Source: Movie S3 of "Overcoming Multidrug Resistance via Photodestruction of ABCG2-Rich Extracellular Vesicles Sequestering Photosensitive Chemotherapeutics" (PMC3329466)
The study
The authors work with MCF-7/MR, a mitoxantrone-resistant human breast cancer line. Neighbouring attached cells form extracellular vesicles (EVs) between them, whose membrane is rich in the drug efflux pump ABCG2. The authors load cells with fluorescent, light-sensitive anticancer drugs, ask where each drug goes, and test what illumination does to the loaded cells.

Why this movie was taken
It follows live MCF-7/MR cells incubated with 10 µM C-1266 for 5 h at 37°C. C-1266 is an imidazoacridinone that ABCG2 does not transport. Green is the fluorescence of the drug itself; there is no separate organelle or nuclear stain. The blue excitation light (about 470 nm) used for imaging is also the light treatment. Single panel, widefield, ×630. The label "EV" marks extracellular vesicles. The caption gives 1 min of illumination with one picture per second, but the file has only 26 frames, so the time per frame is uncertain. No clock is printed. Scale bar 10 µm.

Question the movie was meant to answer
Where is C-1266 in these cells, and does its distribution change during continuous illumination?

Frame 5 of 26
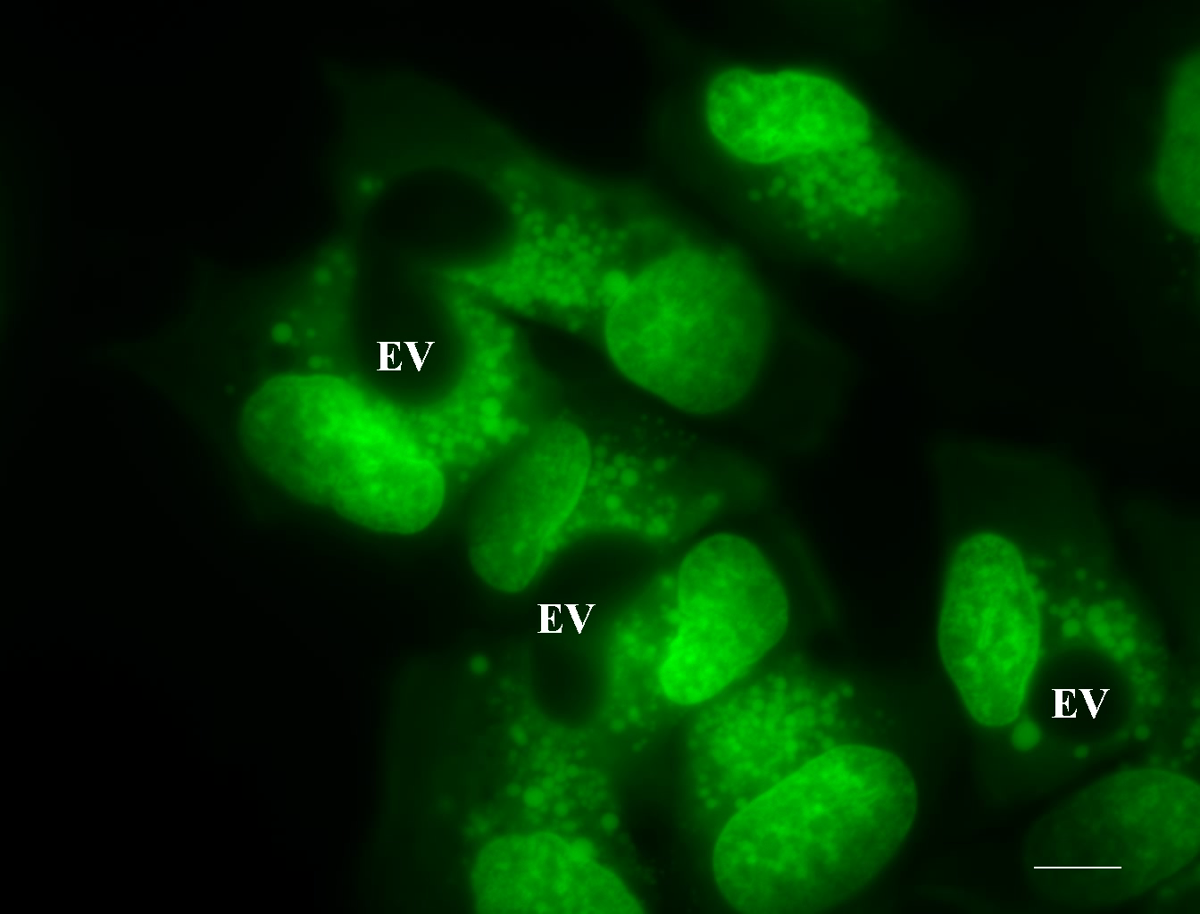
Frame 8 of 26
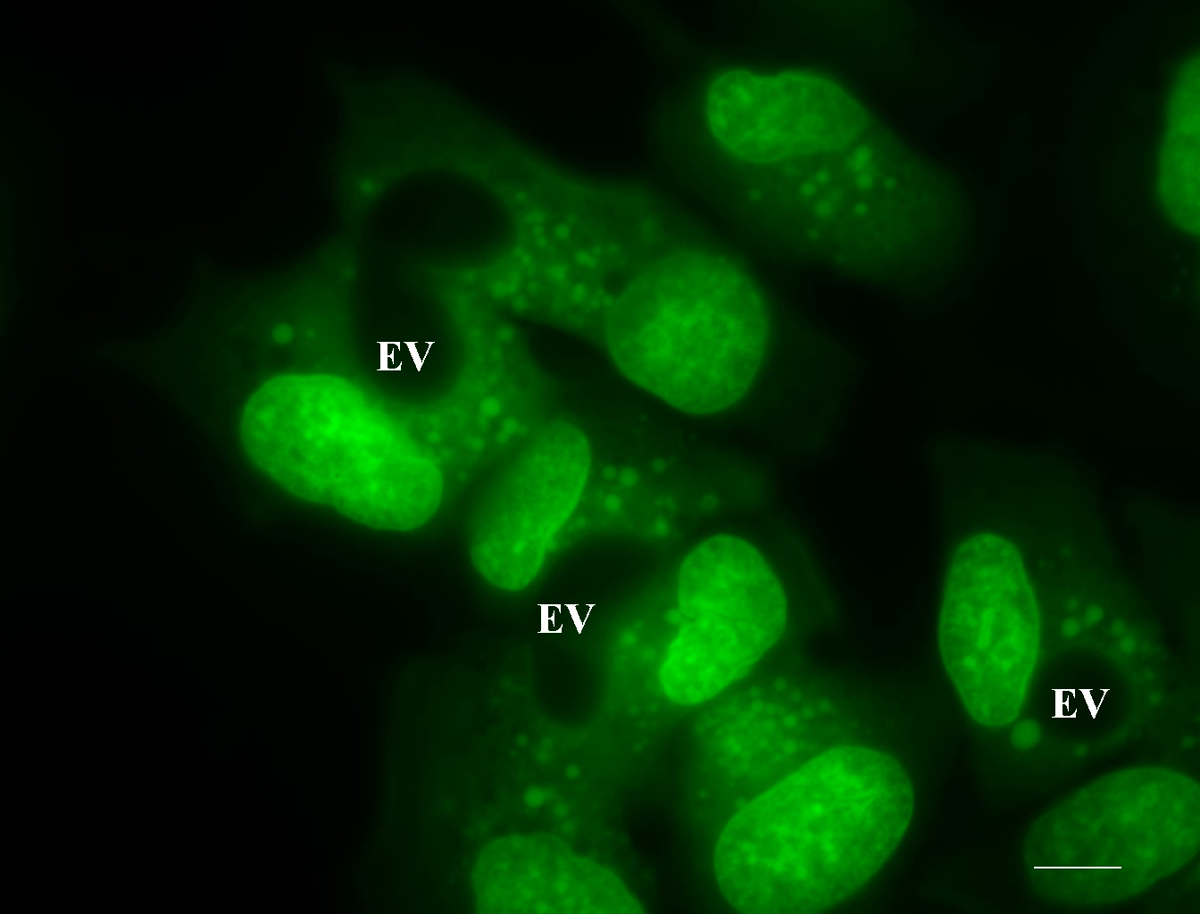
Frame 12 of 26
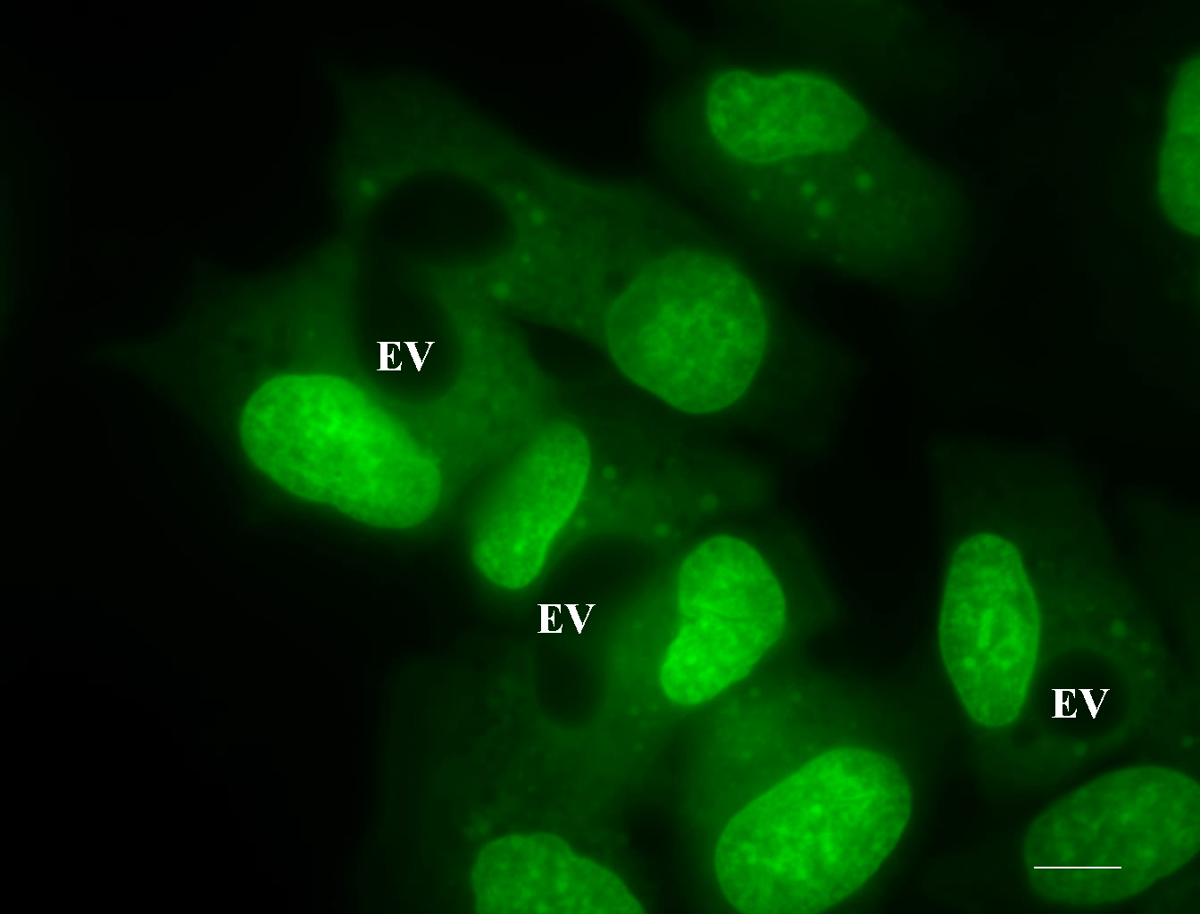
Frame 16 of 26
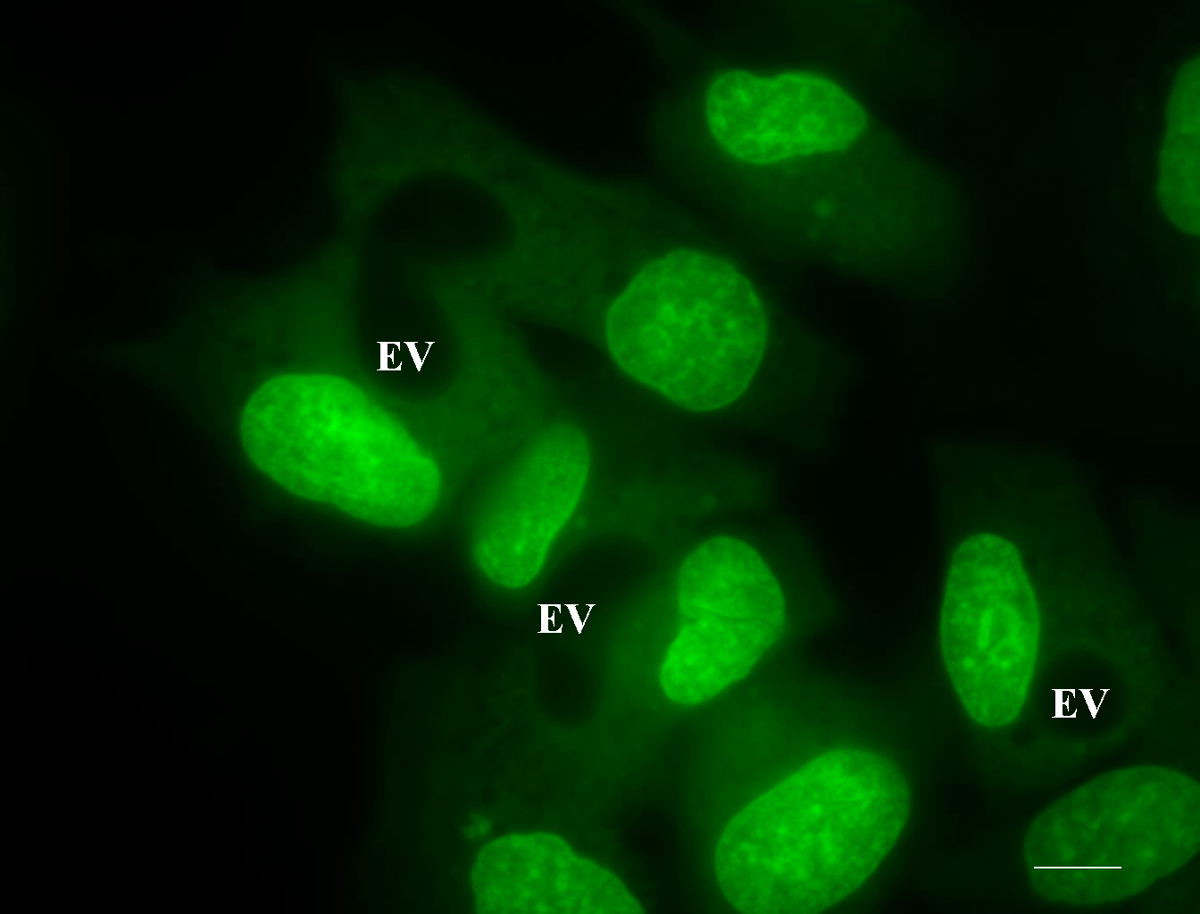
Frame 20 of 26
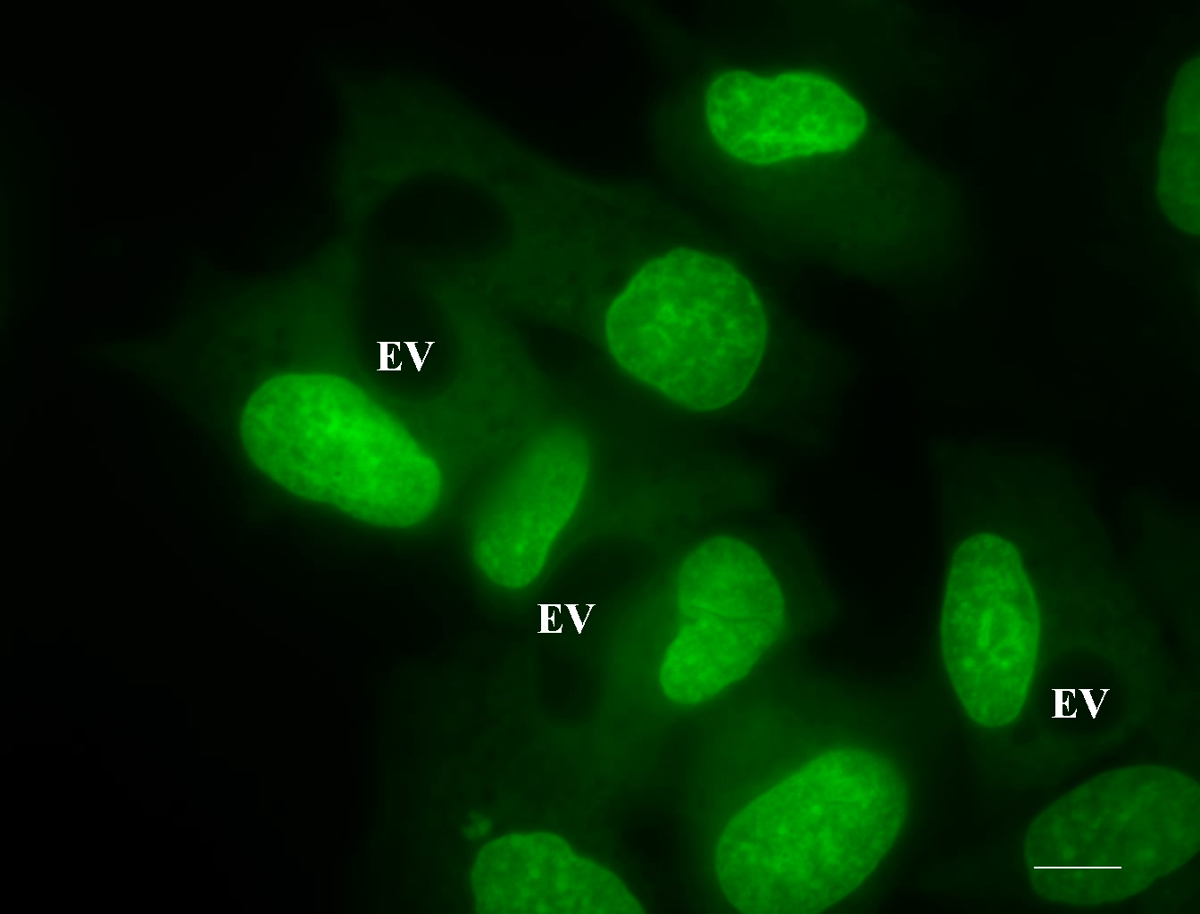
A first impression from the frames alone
One early-loading nucleus dims by about a third and then recovers with few vesicles left to supply it. Seen: this nucleus is among the first to brighten, falls around frames 5-9, then brightens again up to about frame 19, while most other nuclei hold or dim. Bleached molecules do not recover, so part of the dip is probably reversible. Inference: self-quenching of crowded bound drug that eases as drug spreads or bleaches, drug moving between DNA-binding modes, or chromatin change. Its pattern sharpens over the same period, so a focus shift is a serious rival.

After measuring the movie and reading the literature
Some drug-flooded nuclei dim, then brighten again
When light bursts the drug-filled lysosomes, 3 of 10 nuclei in this one movie brighten, dim and brighten again, most strongly on the side facing the lysosomes; crowded drug molecules quenching each other would explain it, but that cause is untested.

The cause of this event is not tested by the file: no lifetime, titration, z-stack or dark interval exists. What can be settled is whether it happens.

It does. As blue light bursts the C-1266-filled lysosomes, the top nucleus rises from 47 to 157 by frame 5, falls to 101 by frame 9 and returns to 142 by frame 19. Steady neighbours exclude lamp and display changes. Including the blur rim leaves the fall and rise (256, 168, 224), and whole-cell light rises 13% between frames 11 and 19 while light outside the nucleus falls. Sharpness holds in the dip; it follows brightness in the recovery and again in the final fade, as a fixed haze would produce, but some focus contribution cannot be ruled out.

The first reader saw one nucleus. I count 3 of 10 with a dip and recovery of at least 10%. The event is local: in 3 of 8 nuclei with a testable axis (top, round, bottom-left), the pole facing the lysosomes is first brighter than the far pole, then darker, then brighter again. A fourth dips there without inversion; the remaining four show little or nothing.

The simplest account is self-quenching: drug crowded on DNA emits less per molecule, and the signal returns as light destroys part of it. Such a curve with one bleaching rate fits all ten nuclei from frame 9 within 5% and gives the top nucleus the largest load. The evidence is not one-sided. A bleaching model with a free late supply in each nucleus fits slightly closer with ten more parameters. It needs, however, a supply to the top nucleus of 228 units when everything outside holds 138 and loses only 18, and it does not explain the inversion. Lysosome load does not significantly predict the dip (p = 0.12), arrival time hardly predicts recovery across all patches, and some brighter nuclei barely dip. I put quenching at about 55%, late supply 18%, altered binding or chromatin 15%.

The three other movies use other drugs and slow release, so they cannot test it. The paper reports only a gradual nuclear increase, and Figure 5A shows this field only before and after. Figures 1, 6, 9, S1 and S2 add no C-1266 time trace. Nearest known is self-quenching of crowded labelled peptides in cells; the light-driven, polar twin peak with this drug is what remains new. Lifetime imaging of the near pole around frames 8-10 would decide.

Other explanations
1. Late resupply from remaining or hidden vesicles, with bleaching (about 18%). For: fits frames 9-26 about as well; vesicles remain to about frame 15; near-pole recovery expected. Against: in the top nucleus it needs 228e4 counts of supply in frames 9-19, while all light outside that nucleus is 138e4 and falls by 18e4, so released drug would have to brighten about 12-fold; vesicle release in frames 1-9 gave about 2-3 fold. It does not account for near pole falling below far pole.
2. Change in chromatin or drug binding mode, including photodamage (about 15%). For: contrast rises in recovery. Against: chromatin pattern persists (r 0.86-0.95), all texture classes recover alike (1.38-1.46). Not excluded.
3. Transient acidification, oxygen depletion or triplet state (about 5%). Reversible, but a lasting polar zone fits slow bound drug better (inference).
4. Focus or nuclear shape change (about 4%). For: sharpness tracks recovery at r = 0.98. Against: blur-inclusive and whole-cell sums recover; no loss of sharpness in the dip.
5. Vesicle haze loss as main cause (about 3%). It inflates the first near-pole peak; it cannot produce the later rise.
6. Lamp, exposure or display change: excluded by steady neighbours.

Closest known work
Nearest in principle: PMC4738315 (passages opened): crowded fluorophore-labelled peptides self-quench in cells, so dark regions can hold more probe than bright ones. Same: brightness reported upside down. Different: peptides at membranes, no light-released drug, no nucleus that dims and recovers.
Nearest in system: PMC3329466 (opened): same movie, release and nuclear gain only.
PMC10459729 (passages opened): blue light releases acridine orange from lysosomes and green signal rises; no twin peak in the passages read.
PMC2362878 (passages opened): sister drug C1311 intercalates strongly (4.5e6 per M bp, site 3.5 bp); no self-quenching in the passages read.
PMC4459871 (passages opened): imidazoacridinones as photosensitisers in yeast; no match on quenching.
PMC3445590 and PMC11623935 (search openings only): doxorubicin lifetime in nuclei; slow diffusion of weakly basic drugs.
Left as new: the polar, twin-peaked time course in light-flooded nuclei with this drug.

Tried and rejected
Focus, drift, lamp/display change as full cause. Chromatin-class-specific recovery: little difference. Went against or failed to support my reading: load per nuclear area v dip p = 0.12; total load v dip p = 0.63; arrival v recovery over all patches rho -0.16, and positive in mid, cent, big, bottom-right; free-supply model has lower rms than quench (4.75 v 5.1%), although quench wins on BIC and beats a shared-supply model (6.2%, BIC -888); pole inversion absent in 5 of 8 nuclei. Other movies not comparable. Time per frame is unknown, so rates are per frame.

